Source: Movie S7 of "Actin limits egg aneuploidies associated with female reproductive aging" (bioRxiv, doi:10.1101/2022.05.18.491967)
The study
The authors ask whether F-actin has a role in how sister chromatids stay together in mouse eggs, in relation to female reproductive ageing. They change cohesion, F-actin and microtubule dynamics with targeted protein degradation and drugs, and film the chromosomes in live eggs.

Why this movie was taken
It shows one egg (example 1 of 2) from a young mouse, arrested in metaphase II. The cohesin subunit Rec8, which helps link sister chromatids, was partially degraded by TRIM-Away: the egg expresses TRIM21 and was injected with diluted Rec8 antiserum. It was treated with cytochalasin D (label CytoD), which disrupts F-actin, before injection; DMSO-treated eggs are the controls, filmed separately. Magenta is H2B-mRFP, marking chromosomes; the paper does not say what the grey background is. Single panel. Confocal stacks of about 40 µm (1.5 µm sections) were taken every 5 min; the printed clock runs from 0 to 180 min. Scale bar 10 µm.

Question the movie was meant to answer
How do the arrangement and position of the chromosomes behave over three hours when Rec8 is partially degraded and F-actin is disrupted?

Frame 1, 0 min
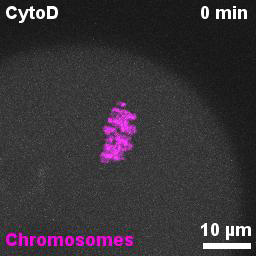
This is a mouse egg held in metaphase II, with 20 chromosomes, each a pair of sister chromatids, gathered at the spindle equator. Kinetochore microtubules pull the sisters toward opposite poles, while cohesin containing Rec8, by now mainly around the centromeres, resists that pull. Normally the egg waits with separase inhibited until fertilisation triggers Rec8 cleavage and anaphase. Here TRIM21 recruits the antibody-bound Rec8 for proteasomal destruction, so the links are weakened without that signal, a rough mimic of cohesin loss with age. Cytochalasin D asks whether F-actin helps restrain or, alternatively, drives chromatid separation once cohesion is weak. Spindle microtubules and F-actin are not labelled, so their behaviour must be inferred.

At the start the chromosomes still form a metaphase plate, a single band of H2B about 12–13 µm long and 5–7 µm wide. Its edges are ragged, and one small chromosome mass sits at an end of the plate, but nothing lies far out toward a pole. Enough cohesion therefore probably remains to balance spindle tension, although touching sisters cannot be told apart here. The plate's centre lies about 17 µm inside the nearest visible egg edge, and its nearest end about 10 µm. MII spindles usually sit close to the cortex through actin-dependent forces, so F-actin loss may have released it, but a DMSO control egg starts with its plate almost as deep (about 13 µm), so this position alone does not show that.

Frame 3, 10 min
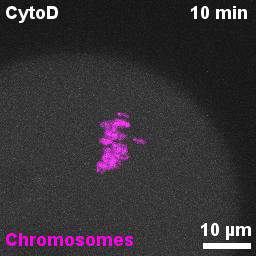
Cohesion has probably given way on one chromosome while most of the plate still holds. At 5 min all the H2B signal was in the band. By 10 min a single rod about 3 µm long lies beyond one face of the plate, its centre some 5–6 µm from the plate's midline. It points along the presumed spindle axis, as expected if kinetochore microtubules are pulling it poleward, and it got there within one 5 min interval. Its small size suggests a lone chromatid whose sister link failed, but no partner is visible on the opposite side, so an intact chromosome that lost its balanced attachment is also possible.

Several chromosomes within the plate now look drawn out along the same axis, perhaps from stretching under tension or a slight change in orientation. Triggered anaphase would split all pairs almost together; this single escape fits piecemeal weakening of Rec8 links. Without the DMSO eggs, it cannot yet be tied to F-actin loss.

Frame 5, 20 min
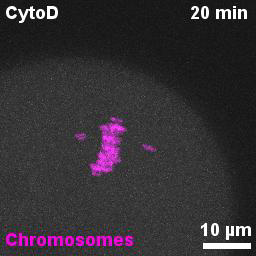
A second small chromatin body has left the plate on the opposite side, so a separated sister pair is now the better reading of the first escape. This body appears dimly about 4 µm from the plate's midline at 15 min and reaches about 6 µm by 20 min. The two bodies are similarly small and lie roughly along the presumed spindle axis, about 14 µm apart, as expected if opposing kinetochore microtubules are pulling sisters whose Rec8 links failed. Their staggered exits mean they could still be chromatids from different pairs.

The first body moved about 2 µm farther by 15 min, then nearly stalled around 8 µm out, perhaps nearing the limit of poleward pull. The remaining chromosomes have instead drawn into a tighter plate, about 4 µm wide through its middle, so the earlier stretching was transient. Most pairs therefore probably keep enough cohesion to balance tension, and loss remains piecemeal rather than anaphase-like.

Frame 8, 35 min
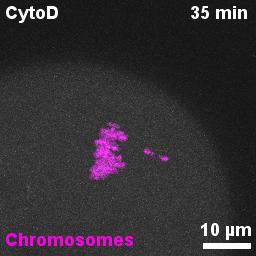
The balance on at least one separated chromatid has probably failed again. The body on the far side of the plate is gone by 25 min, when chromatin juts from the facing edge of the plate. By 30 min a similar body leaves the opposite face. At 35 min two small bodies lie on that one side, about 8 and 12 µm from the plate's midline. Perhaps the lone chromatid lost its microtubules, crossed the plate and attached toward the other pole: without a sister it cannot sustain bipolar tension, and low tension favours detachment by Aurora kinases. The 5 min gaps also allow one chromatid rejoining or leaving the imaged depth while another escapes. A faint H2B thread between the two bodies leaves open a stretched chromatid.

The outer body crept from about 8 to 12 µm, so its earlier stall was not a poleward limit. Several chromosomes now jut from the plate's same face, suggesting uneven alignment, but most remain together.

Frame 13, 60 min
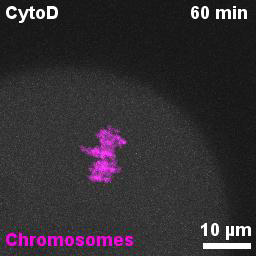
The stray chromatin has returned to the plate, so escape here is reversible and the spindle probably still re-captures and congresses what it loses. The two bodies draw together by 40 min, roughly 10 µm from the plate's midline, and stay side by side at 45 min. Within the next 5 min chromatin is about 6 µm out, touching a strand from the plate, and by 55 min nothing remains outside. Together they carry about twice the H2B signal that each single body had at 20–30 min, when each held roughly 3% of the total, closer to one of 40 chromatids than to one of 20 chromosomes. Two separated chromatids drawn to the same pole therefore remain a good reading. Their meeting does not show a surviving link, because in a DMSO control egg two strays also meet and then part, but a stretched chromosome or entangled arms cannot be excluded. New kinetochore attachments and chromokinesin push along the arms could drive the return.

By 60 min another projection reaches about 5 µm from the midline on the opposite face, and the plate is narrow and stepped. It may be the returned chromatin crossing over or a different chromosome. If cytochalasin worked, these excursions probably depend on microtubules rather than F-actin.

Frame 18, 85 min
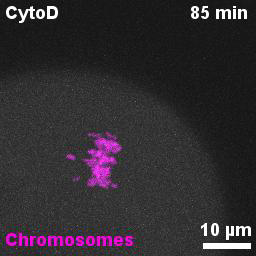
Chromosomes are again losing their balance on the spindle, now at several sites, probably because weakened Rec8 links resist microtubule pull less reliably. The projection seen at 60 min shortens by 65 min, stretches to about 6 µm from the plate's midline at 70 min, and is drawn back by 75 min. A rod then emerges at a similar level by 80 min and lies free about 6 µm out at 85 min. It could be the same chromatin failing again, or a neighbour.

A second, dimmer body appears about 5 µm out on the same face at 85 min, with a small lobe protruding opposite it. Those two could be separating sisters, but their identity is unresolved, and chromosomes moving in depth could look similar. Thin chromatin also juts from one end of the plate from 75 min, and the margins are looser. Still, most chromosomes remain in a plate 11–12 µm long, so this is piecemeal disorder rather than anaphase.

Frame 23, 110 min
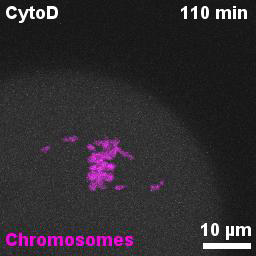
Cohesion is now probably failing on several chromosomes, and the spindle is less able to bring strays back. At 90 min a small body lies about 8 µm from the plate's midline, where the lobe had been, and by 100 min three bodies stand on that side, about 5, 7 and 12 µm out. By 105 min the middle one has probably joined the outermost, whose signal roughly doubles. On the opposite side, the 85 min rod dips inward, then travels from about 6 to 12 µm by 105 min. Small chromatin bodies stay on both sides from 90 min onward, so separated sisters are likely, although no pair can be matched.

Single chromatids attached to one pole would drift this way, the rod at roughly 0.4 µm/min and the joining body nearer 0.9. Return is still possible: the dim body goes out to about 9–10 µm, comes back to 6 µm by 105 min, then disappears by 110 min, by rejoining the plate or leaving the imaged depth. The last strand to emerge, at 105 min, is free by 110 min, and another rod juts from the opposite face. Most chromosomes still hold an 11 µm plate, so loss spreads without synchronous anaphase.

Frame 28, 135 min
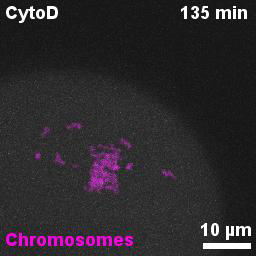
Chromatids are probably now scattering along the whole spindle, as more pairs lose cohesion than the spindle can realign. Four bodies were clearly free of the plate at 110 min and six at 115 min; by 120 min some had met end to end or side by side, leaving about four distinct masses that partly come apart again by 125 min. By 135 min about eight are free, roughly five on one side and three on the other, so loss has speeded up but still comes piecemeal. Small pieces leave one face from 125 min onward, and a new one sits about 5 µm out on the other at 135 min.

The outermost bodies linger about 12–15 µm from the plate's midline, probably near the poles, where poleward pull would run out. One rod instead reverses, going from about 12 µm at 125 min to 8 and then 4–5 µm by 135 min, about 0.75 µm/min. It had probably gone out at much the same pace, from about 5 to 12 µm between 110 and 120 min, so congression or re-attachment toward the other pole probably still works. The remaining plate is still about 10 µm long but looser, about 6 µm wide, and dimmer, perhaps partly from bleaching. In a DMSO control egg with partial Rec8 loss, strays are back in a compact plate by 110–120 min, so continued scattering here fits a loss of restraint by F-actin, though unequal Rec8 loss between eggs could also explain it.

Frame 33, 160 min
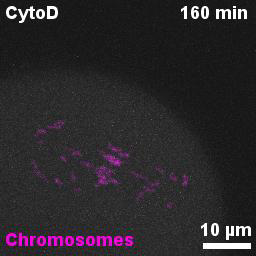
Most pairs have now probably lost enough cohesion for the metaphase plate itself to collapse. Loss is concentrated at first along one part of the plate, which skews and frays at one end by 145 min, then becomes widespread. By 150 min many more small bodies lie on one side, and scattering on the other catches up by 155–160 min. What remains resolves into parallel bars along the spindle axis, probably sister pairs being stretched or slipping apart, and by 160 min only two small clusters persist near the equator.

About 16 or more pieces now spread over roughly 33 µm along the presumed spindle axis and 14 µm across it, at many distances from the equator. That is close to the size of the spindle labelled in another egg of the study with partial Rec8 loss (about 30–32 by 12 µm), so the pieces have probably stayed on the spindle, with the outermost, about 16 µm out, near its poles. Separase-triggered anaphase would instead send two coherent sets poleward, so single chromatids with independent, unstable attachments fit better. Pulling apart evidently continues under cytochalasin, probably through microtubules. A DMSO control egg still holds a compact plate at 160 min, so F-actin loss probably promotes this scattering, although the eggs may differ in how much Rec8 remains.

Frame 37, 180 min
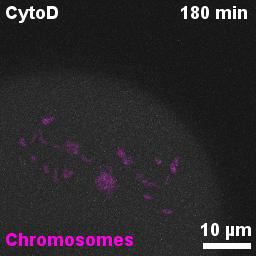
The plate is now gone: the last pairs near the equator have probably lost the sister tension that kept them aligned. At 165–170 min, four or so bars remain side by side, each about 4 µm long and pointing along the spindle axis, so the clusters seen at 160 min probably contained pairs under tension. Between 170 and 175 min this row breaks up; by 180 min one rounded mass about 4–5 µm wide remains, with pieces on both sides. It may hold pairs with residual cohesion, or chromatids crowded or overlapping in depth.

About 17 other bodies now span roughly 33 µm, hardly wider than before, so late loss mainly fills the existing spindle. Their positions keep reshuffling rather than settling into two polar sets, which favours unstable microtubule attachments on single chromatids over anaphase. A DMSO control egg with partial Rec8 loss still keeps nearly all its chromosomes in one plate at 180 min, so F-actin more likely restrains scattering than drives it, although single eggs cannot exclude a difference in remaining Rec8.

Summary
In a metaphase II egg, Rec8-containing cohesin lets paired sister chromatids resist opposing microtubule pulls and stay at the spindle equator. TRIM-Away weakens that link without the fertilisation signal. At 0 min this egg held a 12–13 µm plate. Single bodies left it from 10 min, but those strays had returned by 60 min, so the spindle probably could still recapture and congress them. From 85 min more escaped, and from 90 min some were always out on both sides. About eight were free at 135 min. The plate collapsed between 145 and 160 min. By 180 min one 4–5 µm mass remained among about 17 other bodies spanning roughly 33 µm. Most were probably single chromatids with unstable attachments. Escapes were staggered and pieces never gathered into two polar sets, which argues against separase-triggered anaphase. Microtubules probably moved them, but neither spindle nor actin was labelled.

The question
The chromosomes began aligned, lost individual members reversibly, then scattered along the presumed spindle. The movie answers this clearly as a description of one egg. The frames at 0 min (plate), 20 min (bodies on both sides), 85 min (looser plate with strays), 135 min (about eight free) and 180 min (plate gone) show it. Exact counts are less certain, because touching or overlapping chromatids merge and pieces can leave the imaged depth. The plate also stayed about 17–18 µm inside the egg edge to 135 min. This movie alone cannot assign the scattering to F-actin loss, but the controls help. A DMSO egg (Movie S5) also shed a few bodies, up to about 12 µm out, from about 50 min. They were back by 110 min and the plate was compact at 180 min, having moved from about 13 to 5 µm from the edge. A second cytochalasin egg (Movie S8) scattered from 40 min. F-actin therefore probably restrains scattering rather than starting the escapes. A later study agrees: cytochalasin D speeded scattering in eggs with reduced REC8, and caused some splitting by itself (PMC12618256). How much Rec8 remained in each filmed egg is unknown.

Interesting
1. Early strays came back (10–60 min), and one returned at about 0.75 µm/min near 130 min. Each early stray held roughly 3% of the H2B signal, which suggests a single chromatid, perhaps switching poles, more than a whole stretched chromosome. I am confident of the movements, less so of identity. DMSO strays return too, so return does not need F-actin loss. Labelled kinetochores, filmed every 30 s, would show whether one or two return; Aurora inhibition would test for attachment switching.

2. Collapse took about 15–25 min after two hours of piecemeal loss. Cohesion may cross a threshold, or a failing spindle may release pairs together. Separation rose sharply when REC8 fell below about half in other mouse oocytes (PMC12618256). Another cytochalasin egg (Movie S15) kept a plate to 160 min despite strays, so full collapse is not inevitable. The acceleration is clear; its cause is a guess. Measuring tagged Rec8, inter-kinetochore distance and tubulin in the same egg would separate these.

3. Late pieces filled a field about 34 by 14 µm, close to the 30–32 by 12 µm spindle labelled in another egg (Movie S16), although SiR-tubulin itself stabilises microtubules. The spindle may therefore keep its size while its chromosomes lose alignment. I am moderately sure of the match. Live tubulin at a low dose and pole markers would test it, and acute microtubule depolymerisation would show whether movement needs them. In that SiR-tubulin egg most chromosomes stayed in the plate, which fits motion by dynamic microtubules.

